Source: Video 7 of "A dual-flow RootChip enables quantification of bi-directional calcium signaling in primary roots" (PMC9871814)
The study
The authors grow Arabidopsis thaliana primary roots in a transparent microfluidic chip whose inlets at both ends of the observation chamber let them apply solutions at the root tip or at the differentiation zone, on both sides or on one side only. They film calcium under salt (NaCl) or drought-like (PEG) stress.

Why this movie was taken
It is the one-sided salt test at the tip. A 9-day-old plant expresses the cytosolic calcium sensor G-CaMP3 (green, brighter when calcium rises). 100 mM NaCl in half-strength MS medium enters through inlet D (top) and control medium through inlet C (base), side by side at 20 µl/min, from the tip end. Single panel, widefield epifluorescence, 5x lens. The pointed right-hand end appears to be the tip; the shootward side is left. The printed clock runs from 0 to about 179 s; the 95 frames are about 1.9 s apart on average. The scale bar in the frame reads 200 µm (the caption says 290 µm).

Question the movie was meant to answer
Does calcium in the root change when salt reaches one side of the tip, and if so where, when and with what spread?

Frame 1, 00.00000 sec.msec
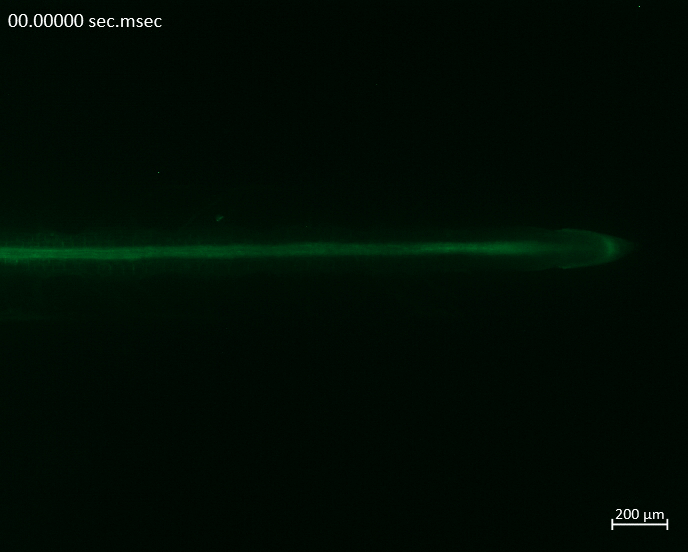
The root is at rest, with low cytosolic calcium in most of its cells and no visible difference between the salt-facing and control-facing flanks. A growing Arabidopsis root tip has a cap covering a meristem, with elongating and then differentiating cells shootward. Epidermis, cortex and endodermis surround the central stele, which holds the vascular tissue. Cells normally keep cytosolic calcium near 100 nM by pumping it into the vacuole, ER and cell wall, so opening channels can raise it within seconds.

In other work, salt triggers such a rise through both osmotic and sodium-specific sensing, and local salt starts a wave that travels shootward through cortex and endodermis. Here salt bathes only one flank from the tip, testing whether the response stays on that side, crosses the root or runs along it.

G-CaMP3 is brightest in the stele, while the outer tissues are barely visible, apart from faint cell outlines shootward. At the tip, it marks the cap's edge and a small zone near the apex, with a dimmer meristem behind. Because this single-wavelength sensor's brightness also depends on its amount and on tissue thickness, the bright stele need not mean higher calcium; only changes from this baseline will be informative.

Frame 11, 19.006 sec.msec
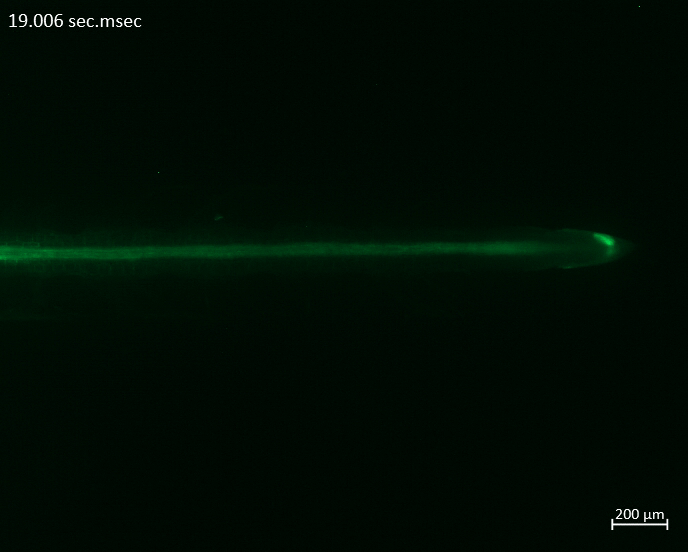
Cells on the salt-facing flank of the tip have raised their cytosolic calcium, and the mature stele at the shootward edge of view, over 2 mm away, has begun to do the same. G-CaMP3 brightens in a small patch just behind the apex from about 6 s, more than doubles by 11 s, and by 19 s extends toward the apex, spanning roughly 100 µm. These are probably outer root cap cells, perhaps with young epidermis beneath, which widefield cannot separate. The control-facing flank stays near baseline apart from one faint spot at the shootward end of the cap.

The tip cells probably meet the salt first. Sodium and water loss likely open calcium channels in their plasma membranes, perhaps with release from stores; the sensor reports only the rise, not its trigger. The creep toward the apex could be cell-to-cell signalling or advancing salt.

The mature stele starts within about 5 s of the tip and is some 25% above baseline by 19 s, while the stele 1.0 to 1.5 mm behind the tip hardly changes. The young stele about 0.5 to 0.8 mm behind the tip instead dims by about 10%, so calcium may be falling there. Because salt arrival is not marked, the clock does not give true delays.

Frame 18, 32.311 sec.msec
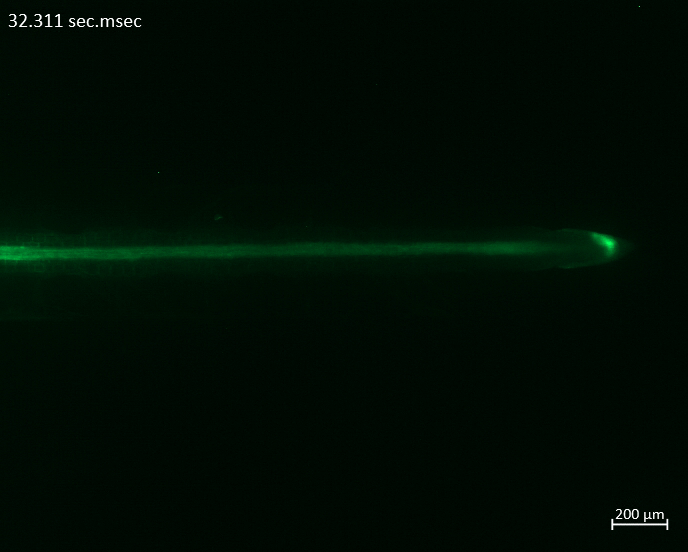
Calcium is rising strongly in the stele at the shootward edge of view and starting to spread tipward, while the tip response persists. G-CaMP3 there climbs from about 25% above baseline at 19 s to about 70% by 28 to 32 s. The neighbouring outer cells become slightly clearer on both flanks, with overlapping glow limiting how well widefield can assign the layer. The raised stretch, only tens of micrometres long at 19 s, reaches about 200 µm into view by 30 s.

Because the rise comes in from the edge of view, it may have begun in older tissue that is not filmed. The stele 1.0 to 1.5 mm behind the tip still changes by only a few percent, so no continuous front links the two regions. Salt carried along the flank may have reached the older cells directly, or a weak or fast signal may have run through undetected. Nearer the tip, the young stele dims slightly further, while the stretch just shootward of it brightens by about 15%.

At the tip, the strongest signal has moved from the salt-facing flank toward the apex. The first responders have reached a plateau, so influx and pumping are probably close to balance there, while their neighbours are still rising. The control-facing flank of the tip stays near baseline.

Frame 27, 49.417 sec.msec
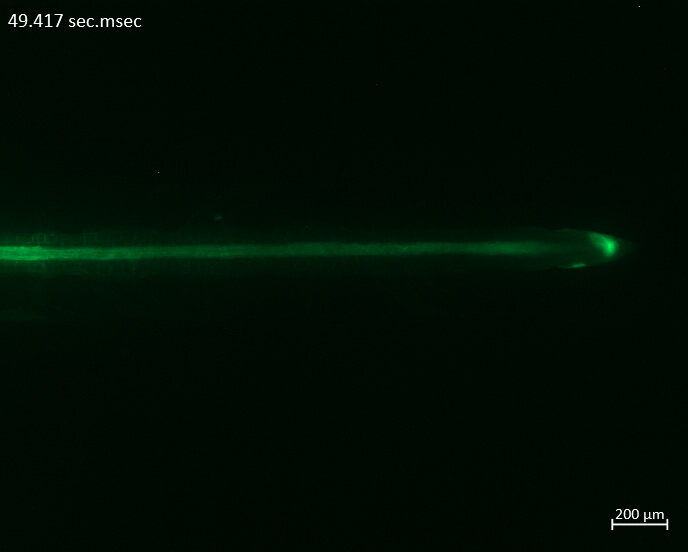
Calcium is now rising on the control-facing flank of the tip too, so the response is no longer one-sided. G-CaMP3 brightens there in a narrow edge patch from about 42 to 44 s and strengthens through 49 s, some 36 s after the salt-facing flank responded. These are probably lateral root cap or epidermal cells. A dimmer stretch separates them from the apex, so no continuous front is seen reaching them. A signal may have crossed through cells too weakly to detect, or salt may have diffused around the tip into the control stream, which over about 100 µm takes only seconds. The first responders on the salt-facing flank begin to dim from about 40 s, while the apex peaks near 48 s.

In the mature region, the stele's rise advances tipward at roughly 10 µm/s. Its shootward end levels off while files further tipward are still climbing. A relay along the stele, or later responses in younger cells, would give this order. Individual outer cells rise at different times: one on the control-facing side stands out at about 38 to 44 s and then dims slightly, while salt-facing neighbours become clearer toward 49 s. This patchiness suggests cells differ in sensitivity or exposure. The front does not reach the tip; the stele 1.0 to 1.5 mm behind the tip changes by only a few percent.

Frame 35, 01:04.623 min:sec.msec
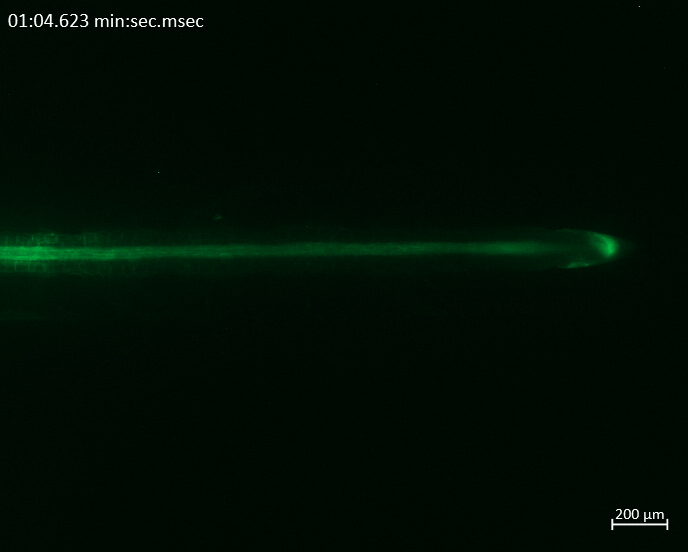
Outer cells of the mature region are now raising calcium on both flanks, somewhat more strongly on the salt-facing side, while the tip response begins to ease. From about 55 s G-CaMP3 strengthens in groups of salt-facing cells, with control-facing neighbours following; at the most shootward edge the two flanks are already about equal. The signal outlines each cell, as expected for a cytosolic sensor in mature epidermis or cortex, where a large central vacuole presses the cytoplasm into a thin layer against the wall.

The stronger salt-facing response fits greater salt exposure on that flank, but the opposite response could reflect either salt mixing or signalling across the root. The stele's rise keeps advancing: files about 350 µm into view, barely raised at 49 s, are roughly a third above baseline by 65 s. Outer cells light up later than the stele beside them, so the stele signal is not simply theirs. The stele 1.0 to 1.5 mm behind the tip still shows only a slight change.

At the tip, the apical peak softens. The control-facing patch peaks at about 55 s, then dims slightly as it spreads along the edge toward the apex. Its first cells are probably starting to pump calcium back out while their neighbours begin to rise.

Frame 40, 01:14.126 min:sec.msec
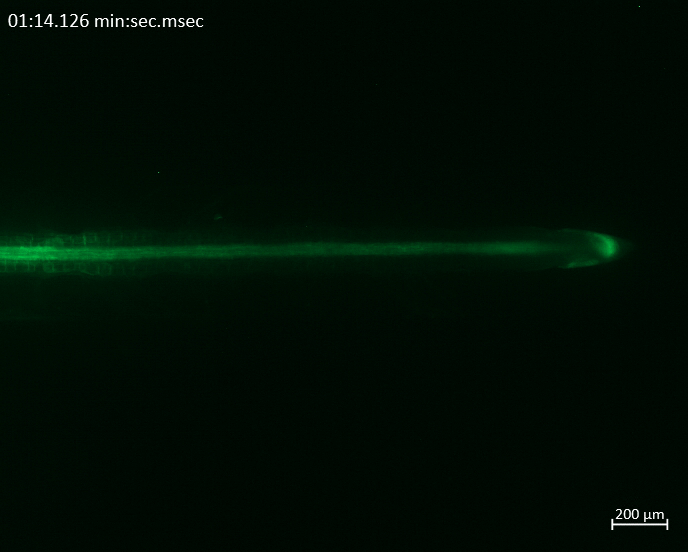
Calcium is now rising in more of the mature region's outer cells, and the control-facing flank is catching up with the salt-facing one. From about 66 to 70 s, G-CaMP3 outlines a row of control-facing cells that were faint before, while further salt-facing cells light up next to those already responding. The stele beside them brightens to about twice its starting level, though glow from overlying cells may contribute.

The outer response moves tipward by roughly 150 to 200 µm, following the stele. Its direction is against the flow entering from the tip end, so a salt front sweeping past would not by itself produce this order. In other work salt waves run shootward from the tip, but a sodium-sensing group of cells in the early differentiation zone has also been proposed to send waves both ways [PMC9960406]. Cells may be relaying a signal tipward, or younger cells may simply respond later to salt already present.

At the tip, the apex eases further and the control-facing patch continues to spread along the cap edge as its first cells dim. The stele about 0.8 to 1.0 mm behind the tip is at its highest, some 20 to 30% above baseline, but the stretch between it and the mature region stays within about 10%.

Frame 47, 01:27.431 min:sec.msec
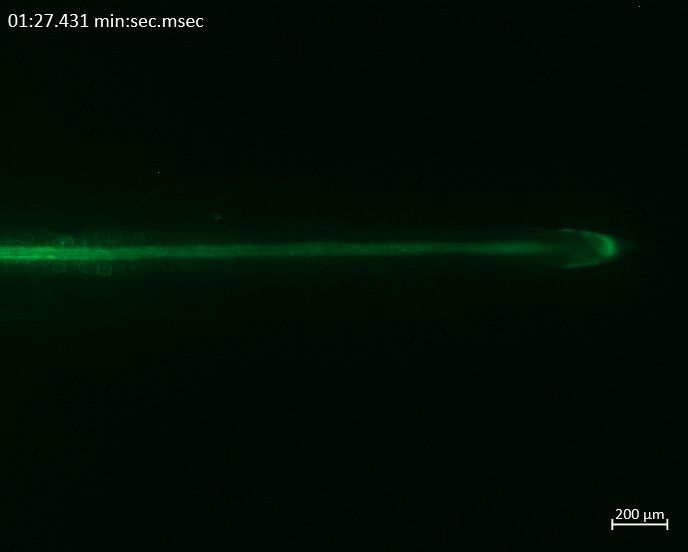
Calcium is now falling in most of the mature region's outer cells, while the stele beside them stays raised. From about 76 s the cell outlines fade gradually on both flanks, first in the more shootward cells, which had also peaked first. A few cells hold their signal longer, including a pair on the control-facing side and one or two on the salt-facing side. Calcium pumps and exchangers are probably now outpacing influx, although salt is presumably still present. Because the stele stays well above baseline as the overlying cells dim, its signal is not just their glow. The outer spread stops, but the stele just beyond the bright zone, about 600 µm into view, still climbs weakly.

At the tip, a new group of salt-facing cells responds. From about 74 s calcium rises along the cap edge just shootward of the first patch, and at about 80 to 84 s it rises abruptly at the shootward end of the cap. The first responders keep dimming throughout, so this is not a second rise in them. The response may be spreading along the lateral root cap, or salt may be reaching these cells later. The control-facing patch weakens, the apex remains raised, and the stele between the two regions changes little.

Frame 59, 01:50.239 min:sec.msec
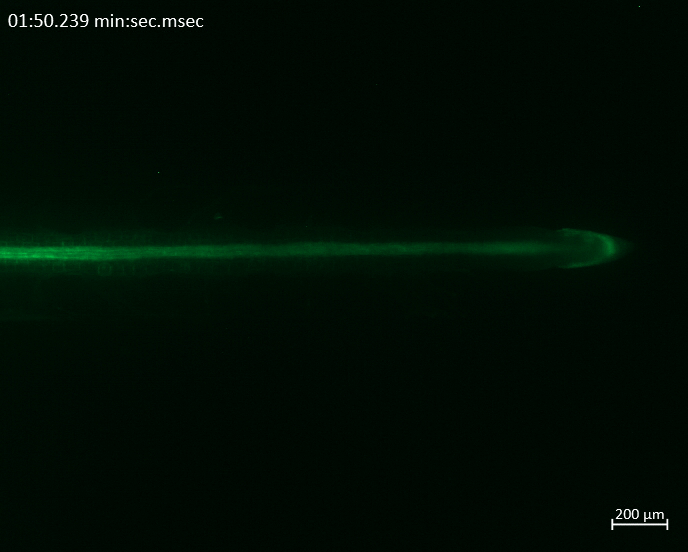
Calcium in the mature region's outer cells is returning toward baseline, while the stele beneath them holds its raised level. The salt-facing cell that stayed bright longest fades by about 99 s, and most cell outlines on both flanks are now faint. Only the control-facing pair remains distinct, and it too dims by 110 s. Each cell's main rise has therefore been a pulse lasting tens of seconds, even though salt is presumably still flowing. Influx channels are probably closing or desensitising while pumps and exchangers clear the cytosol.

The stele's long cell files remain bright, so vascular cells appear to keep calcium raised longer than the outer tissue. In mature roots the endodermis restricts salt entry through the walls, so a relayed signal or water loss could be sustaining this, but the frames cannot tell. Beyond the bright zone, a weaker rise of 20 to 40% continues tipward in some files to about 750 µm from the edge of view, then fades out before the stele 1.0 to 1.5 mm behind the tip. The young stele nearer the tip, about 0.5 to 0.7 mm back, has dimmed to roughly two-thirds of its starting level.

At the tip, the apex eases further, and the newly recruited salt-facing edge peaks by about 105 s. Both stay above their starting level.

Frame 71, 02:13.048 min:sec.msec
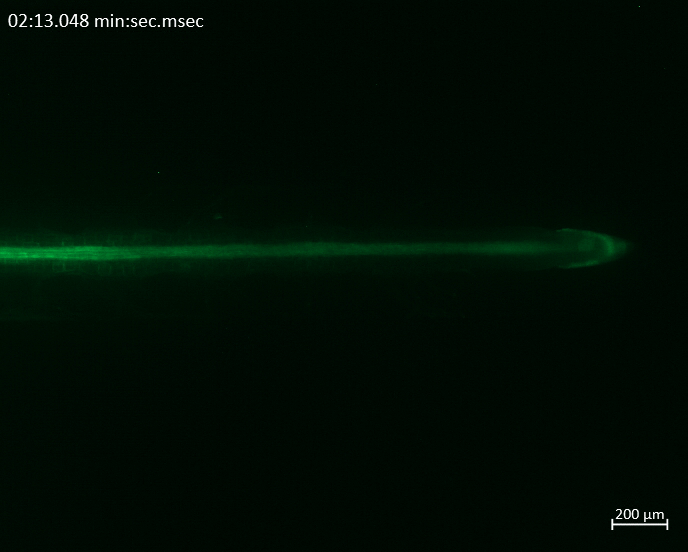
The vascular cells of the mature region are sustaining, and slightly increasing, their raised calcium, while the outer cells around them remain much dimmer than at their peak. G-CaMP3 brightens in the tipward part of the responding stele, from about 70% to 90% above baseline in some files, whose ends now stand out against the dimmer stele beyond. That boundary creeps tipward by only about 40 µm, far more slowly than the earlier front. Most of the gain is thus within files that had already responded, with slow recruitment at their ends. A developmental difference, with older vascular cells more responsive or richer in sensor, could explain why it nearly stalls.

At the tip, new cells respond as the earlier ones recover. The outermost apex begins to rise from about 1:50. From about 1:58 a rounded group behind the apical arc, roughly 170 µm from the extreme tip, also brightens, peaking near 2:10. A short stretch of the control-facing cap edge becomes clearer again too. The rounded group may be inner cap or meristem cells; widefield cannot assign the layer. The apical arc itself keeps dimming. These brief, separate rises suggest successive recruitment, perhaps as salt or a signal penetrates inward.

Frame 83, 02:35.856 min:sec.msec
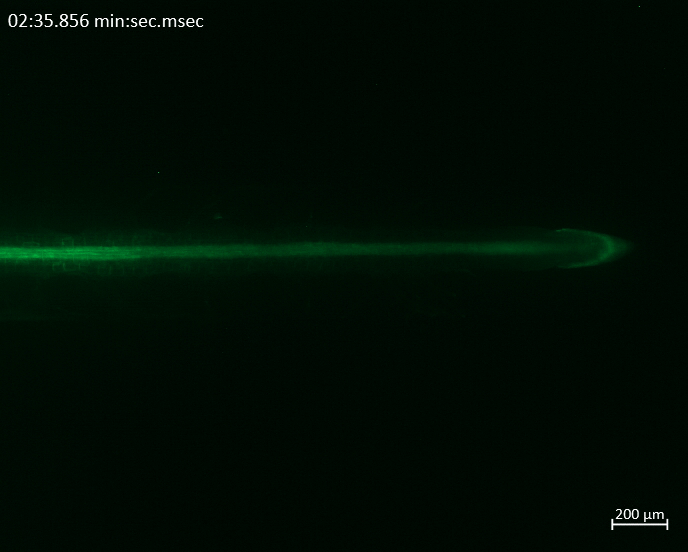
Calcium in most of the mature region's vascular files has reached a plateau, while a few outer cells beside them show a weak second rise. The tipward end of the stele response advances another 50 µm or so, as files at the boundary brighten to about 50% above baseline. This is slow recruitment rather than the faster front seen earlier. From about 2:17 to 2:26, a control-facing outer cell becomes clearly outlined again, more shootward than the round cell that was last to dim on that side, and a salt-facing neighbour becomes distinct by 2:28. The salt-facing cell lies where the longest-lasting salt-facing pulse was, and the control-facing position also responded near 1:20. If these are the same cells, the earlier pulse was not their whole response: their channels probably recovered enough to reopen under continuing stress. Most neighbours stay faint, so this is not a second wave.

At the tip, the inner group and the salt-facing arc ease, but the control-facing side of the apical arc starts a second rise at about 2:16 to 2:20. By 2:36 it has nearly regained its earlier peak. Calcium there is shifting toward the control-facing side rather than settling evenly, perhaps because salt or a signal now reaches those cells more strongly. The intervening root shows no clear rise.

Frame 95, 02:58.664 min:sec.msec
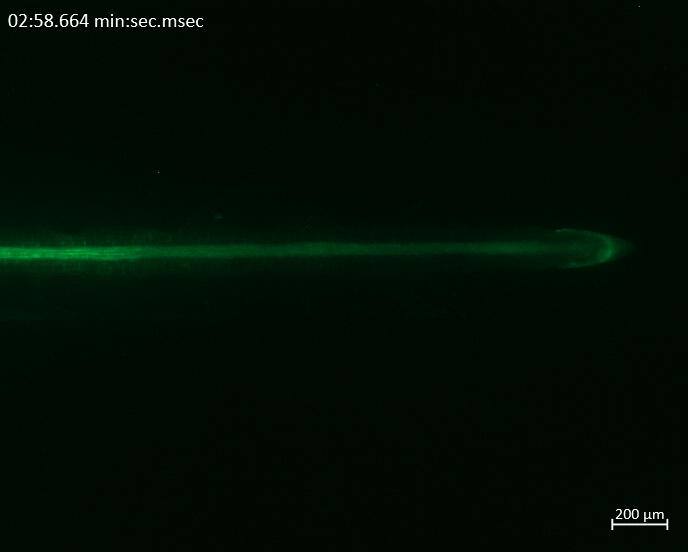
Cells on the control-facing side of the apical arc now carry one of the strongest calcium signals at the tip, as the second pulses in the mature region's outer cells fade. G-CaMP3 on that side of the arc keeps rising to 2:58, matching the arc's centre and exceeding its own first peak, while the salt-facing side, where the response began, has returned close to its starting level. The outermost apex eases as well. Stress is therefore still recruiting cells, probably in the root cap, on the flank meant to receive control medium. Salt mixing around the tip or signalling across it could both do this.

In the mature region, the control-facing cell that pulsed again has dimmed by about 2:43, and the salt-facing cell peaks near 2:43 and then falls. These second pulses again last tens of seconds and stay in single cells, so pumps are probably still clearing calcium after channels reopen. The stele keeps its plateau, and its tipward boundary no longer moves.

Over the three minutes, calcium rose first on the salt-facing flank of the tip, within seconds also in the mature stele, and later on the tip's control-facing flank. In the mature region the rise travelled tipward; no front crossed the quiet stretch behind the tip, so salt transport and an undetected signal remain possible links.

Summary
Root cells keep cytosolic calcium low by pumping it out or into stores, so opening channels raises it quickly. G-CaMP3 reports that balance here. Cells on the salt-facing flank of the tip responded first, from about 6 s, and the strongest signal shifted to the apex by 32 s. The mature stele, over 2 mm shootward, began to rise within about 5 s of the tip, was 25% up by 19 s, and its rise then moved tipward at roughly 10 µm/s. The tip's control-facing flank followed at 42 to 44 s. Outer mature cells pulsed between 55 and 90 s, first more strongly on the salt-facing side and then on both; a few pulsed again from about 2:17. The mature stele instead stayed raised to the end, its tipward boundary creeping about 90 µm after 1:50 and then stopping. At the tip, successive groups responded: the salt-facing cap edge (74 to 91 s), an inner group and the outermost apex (1:50 to 2:15), and finally the control-facing side of the apical arc (2:16 to the end). The stele 1.0 to 1.5 mm behind the tip changed by no more than about 10%, while younger stele about 0.5 to 0.7 mm back dimmed by up to 40%.

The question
The movie answers this partly. Calcium does change: it rises first on the salt-facing flank of the tip, then at the apex, and the response does not stay on that side. The mature stele responds almost as early (clear by 19 s), and the tip's control-facing flank by 49 s. Within the mature region the rise travels tipward, but no front crosses the quiet stretch between it and the tip, so the route is unknown. Salt carried or diffusing around the root, or a fast undetected signal, could link them. In the study's two-sided salt test at the tip, another root also left a quiet stretch behind the tip, but its mature response spread shootward. A control-medium movie of another root showed no such rises, making flow or touch a less likely cause. Salt arrival is not marked and this is one root.

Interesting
1. The rise in the mature region moves tipward, against the inflow, with the stele leading the outer cells (19 to 80 s). Salt waves spreading both ways from the early differentiation zone have been proposed in other work [PMC9960406]. I am fairly sure of the direction, less so of relay over graded sensitivity. A dye in the salt stream and calcium-channel blockers would separate these.

2. Mature vascular files hold calcium raised while outer cells pulse, and their response nearly stalls at a slowly creeping boundary (1:50 to 2:36). They may clear calcium more slowly or receive lasting signals. I am fairly sure of the timing, but not of its cause. Confocal imaging with a ratiometric sensor, salt washout and staining of the endodermal barriers would test it.

3. The young stele about 0.5 to 0.7 mm behind the tip dims from the first seconds, while nothing there shifts position and the control root shows no such loss. Calcium may be falling, or a change in cytosolic pH may dim the sensor. I am confident of the dimming, not of its meaning or of a link to salt. A ratiometric calcium sensor with a pH sensor would tell.

